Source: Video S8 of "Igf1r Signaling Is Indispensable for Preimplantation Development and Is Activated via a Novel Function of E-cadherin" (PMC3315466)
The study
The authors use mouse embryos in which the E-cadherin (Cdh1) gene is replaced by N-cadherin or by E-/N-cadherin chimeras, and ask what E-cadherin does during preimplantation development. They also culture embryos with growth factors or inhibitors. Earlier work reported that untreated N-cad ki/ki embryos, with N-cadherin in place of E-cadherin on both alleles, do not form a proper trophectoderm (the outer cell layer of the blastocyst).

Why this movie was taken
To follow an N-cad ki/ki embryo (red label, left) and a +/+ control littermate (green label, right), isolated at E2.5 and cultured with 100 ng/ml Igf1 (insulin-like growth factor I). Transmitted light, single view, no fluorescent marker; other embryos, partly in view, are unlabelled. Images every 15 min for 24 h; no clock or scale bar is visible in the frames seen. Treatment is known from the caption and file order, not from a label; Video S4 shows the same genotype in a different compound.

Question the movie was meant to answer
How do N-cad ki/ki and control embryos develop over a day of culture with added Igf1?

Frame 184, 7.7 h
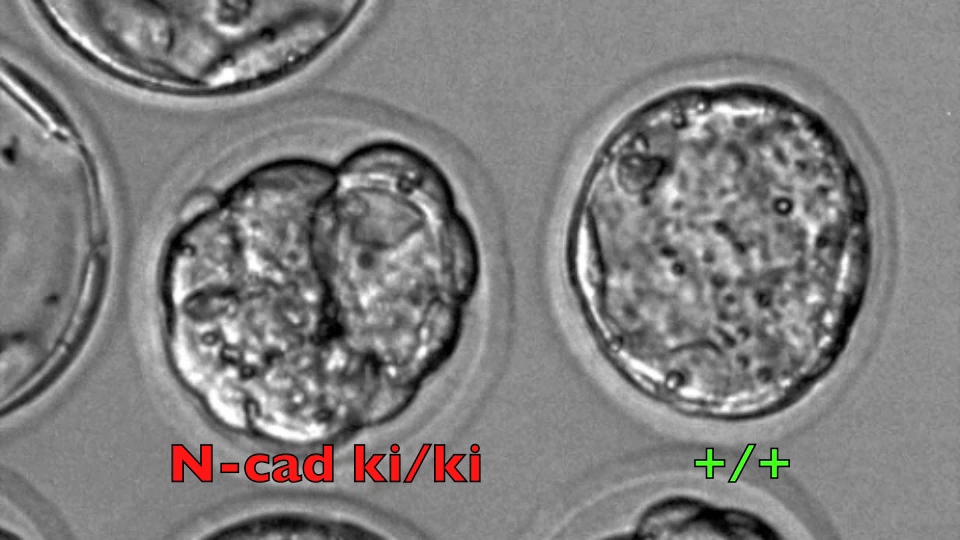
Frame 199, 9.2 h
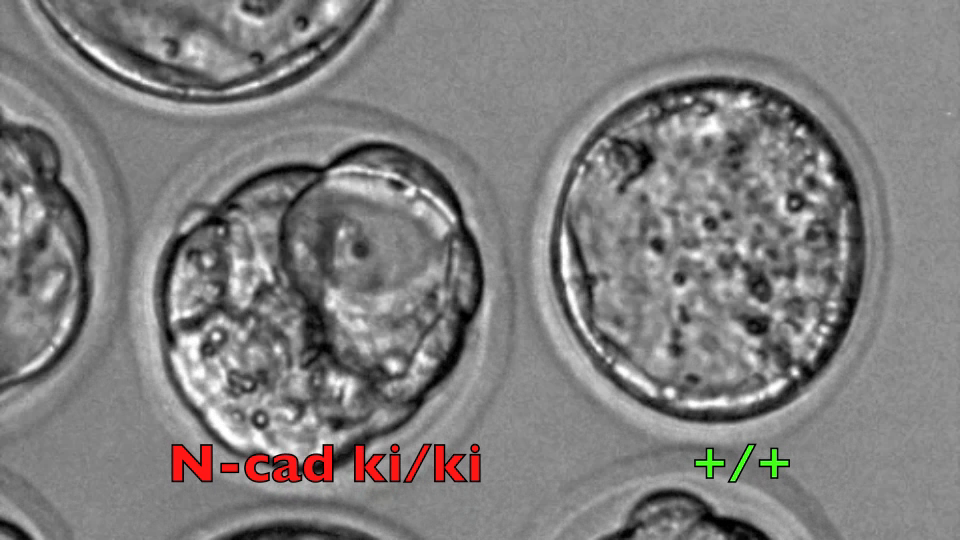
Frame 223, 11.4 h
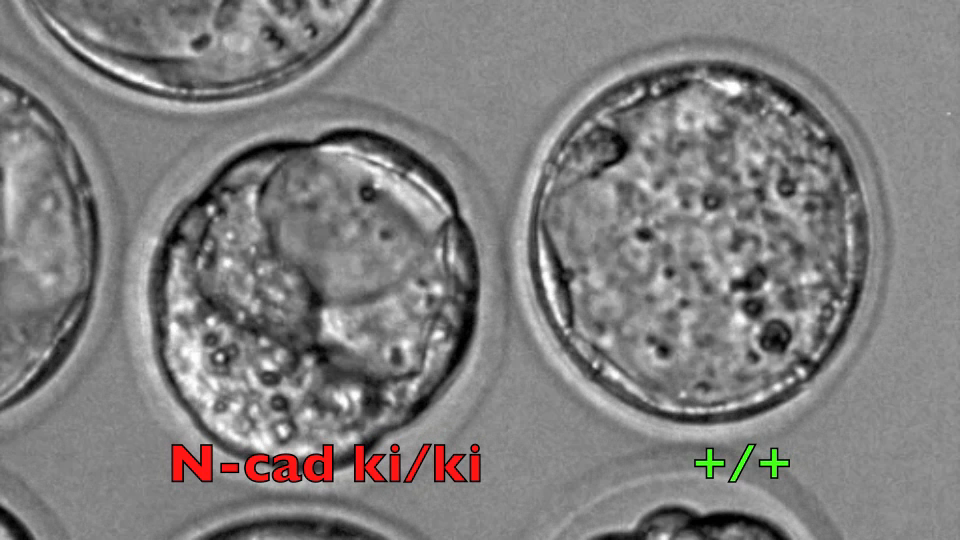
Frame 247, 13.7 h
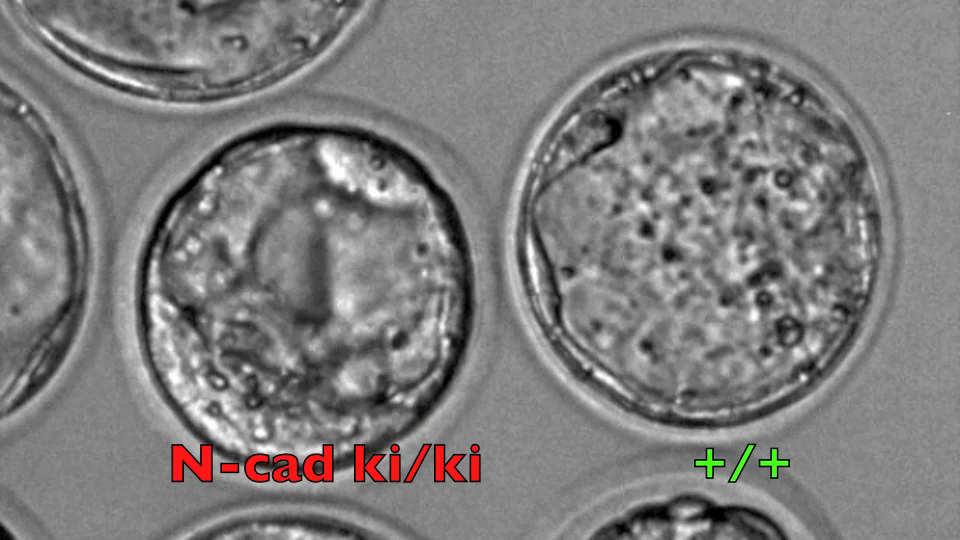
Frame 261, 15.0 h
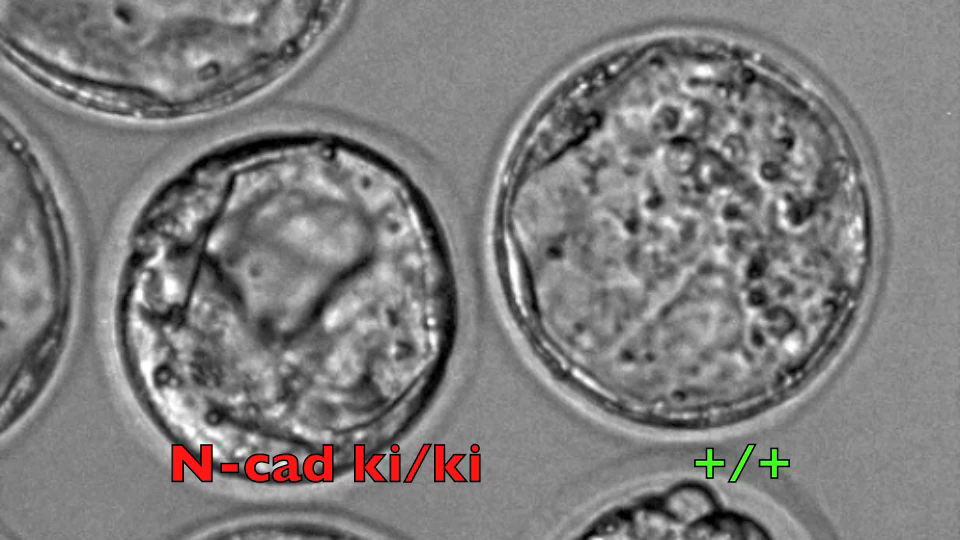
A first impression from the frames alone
In the mutant, fluid uptake comes before surface smoothing, the reverse of the usual order of compaction then cavitation. Seen: a clear compartment is present by about 7.5 h while the outer cells are still lobed and notched. The embryo becomes round and smooth only by about 13.7 h, after it has widened. At 16.0-16.4 h, when it narrows slightly, the surface becomes scalloped again and a flank indents, then smooths on re-expansion. The collapsed control at 1.9 h is equally domed and recovers a smooth surface as it refills. Known: normal mouse embryos compact before they cavitate. Inference: the mutant's smooth 'trophectoderm-like' outline may be produced largely by cavity pressure stretching the outer cells rather than by N-cadherin achieving compaction. If so, outline alone is a poor measure of rescue, and a partial seal may not require prior smooth compaction.

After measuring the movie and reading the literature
Bumpy embryos smooth as their cavities fill
A mutant mouse embryo takes up fluid before its bumpy surface becomes smooth, but both normal littermates whose first filling could be measured in the same paper's movies did so too, so the order is not reversed in the mutant, and whether stretching or pressing against the egg coat does the smoothing is untested.

Missing tests first. Nothing here deflates an embryo on purpose, blocks pumping, or measures pressure, tension or junctions, and no untreated N-cad ki/ki movie is listed. The cause of smoothing is therefore inferred.

The observation is real. In the N-cad ki/ki embryo a clear compartment is visible by frame 181 with the outline still notched. Roughness falls about fourfold, 0.035 to 0.008, as area grows by a third to frame 258. When the embryo narrows by 6% roughness doubles to 0.017, then falls on refilling. The clock is doubtful: 54 distinct images, not the 96 expected for 24 h at 15 min.

The 'reversed order' reading fails. Four of four embryos whose first filling was measured were lobed at first clear cavity and smooth later, and two of these were normal. The S2 ki/+ embryo compacts, becomes lobed again as cells divide, opens its cavity while lobed and goes from 0.042 to 0.005 within a few images. The S1 ki/+ embryo holds a clear cavity while lobed. A lobed late morula is not an uncompacted one. One rescued NcEc embryo (S6) was already nearly round when its cavity was seen, so lobed-first is common here, not universal.

The link to filling is well supported. The second N-cad ki/ki embryo (S4, iloprost) smooths, lobes on spontaneous collapse and smooths again; collapsed, it is as rough as at the same area on first filling, 0.033 against 0.032. S1 ki/+ retraces its curve. E-cadherin-null embryos never fill and stay lobed.

Several results count against area or pressure alone. S4 is rougher on refilling than on first filling at middle sizes. The S8 mutant stays slightly smoother in its dip than at that area before. The S8 control's second collapse changed roughness little. The S2 control is large yet scalloped late, and zona-free expanded embryos in Fig S4B are bumpy. So pressing against the zona may be an essential part, and stretching alone is unproven.

The source shows this experiment as endpoint stills, Fig 5D and Fig S4A, and says the chimera mutants compact normally. It supports trophectoderm identity after iloprost with TROMA-1, so rescue does not rest on outline alone. The nearest paper opened shows that weakly compacting Myh9 mutants open lumens on time or early. What is left as new is a small measured case: the outline follows filling in two treated N-cad ki/ki embryos as in two controls. It is ordinary, and I score it low.

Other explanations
1) Mutant-specific failure to compact, with pressure substituting for adhesion (first reader). For: lobed outline at cavity onset in 2 of 2 N-cad ki/ki. Against: 2 of 2 normal ki/+ are lobed at first cavity; S8 mutant at frame 104 (0.025) resembles S1 ki/+ before cavitation (0.021-0.028). The paper says NcEc and EcNc compact normally, not stated for N-cad ki/ki in passages read. The S8 and S4 clips start too late to see eight-cell compaction, so it is untested in N-cad ki/ki. About 4%.
2) Pressing against the zona, not stretching, makes the outline smooth. For: embryos fill the zona when smooth; S2 ki/+ at 831-901 is large but scalloped; zona-free expanded embryos in Fig S4B are bumpy. Against: S8 mutant roughness already falls over 205-225 before it fills the zona. Not separable here; about 40% as an essential part.
3) Late compaction by N-cadherin independent of fluid. For: label-free roughness falls 0.038 to 0.032 over 167-177, before a clear compartment. Against: it then rises to 0.035 at 181, and smoothness follows collapse and refilling. Main cause about 5%, small contributor about 30%.
4) Division waves. For: cells round up at 281-301 in S2 and pop out near 114-138 in S8; divisions cannot be excluded at 268-278. About 15% as a contributor to the dip.
5) Focus, drift or tracing artefact. For: focus changes near 249-263; label over the lower rim. Against: label-free arc and three settings agree; scallops visible. About 3%.

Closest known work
PMC8096435 (opened by keyword), Schliffka 2021, is the nearest paper opened. Same: maternal-zygotic Myh9 mutants compact weakly yet open a lumen on time or earlier and inflate at the normal rate, and single-celled embryos still accumulate fluid, so fluid uptake does not need full compaction. Differs: myosin mutants, contact angles; no cadherin replacement, and no outline against collapse in the passages seen. Left as new: only the measured outline-area curve in two drug-treated N-cad ki/ki embryos and two ki/+ controls.
PMC3315466 (source, opened in passages): same embryos, rescue only.
PMC6912163 (abstract only): lumen expansion and cell fate.
PMC8460836 (abstract only): cites mouse blastocyst support for pressure-driven lumens; own system MDCK.
PMC3617173, PMC3162003 (abstracts only): pump and tight-junction control of cavitation.
From memory, not checked: trophectoderm flattening on expansion and rounding on collapse is standard embryology.

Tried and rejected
The S8 repeat in a check capped the trace radius at 165 px, too small for the grown embryo; its late values and weak correlations (-0.47; 0.02 in the dip) are invalid and were replaced by a check. A check mutant traces at 119, 124, 138 and after 335 are wrong or doubtful; control traces near 326 are doubtful. S9 traces jump to the zona and were used only by eye. S4 values at 481-501 and after about 721 were dropped. S1 area jumps 51.4k to 68.2k px at 378-383 without explanation; later S1 values were not used. S2 and S1 traces were checked on sample overlays only. Hours in the frame list were rejected. Videos S3, S5, S7 were not opened (limit of five). The call limit was reached before this revision, so no further test could be run.

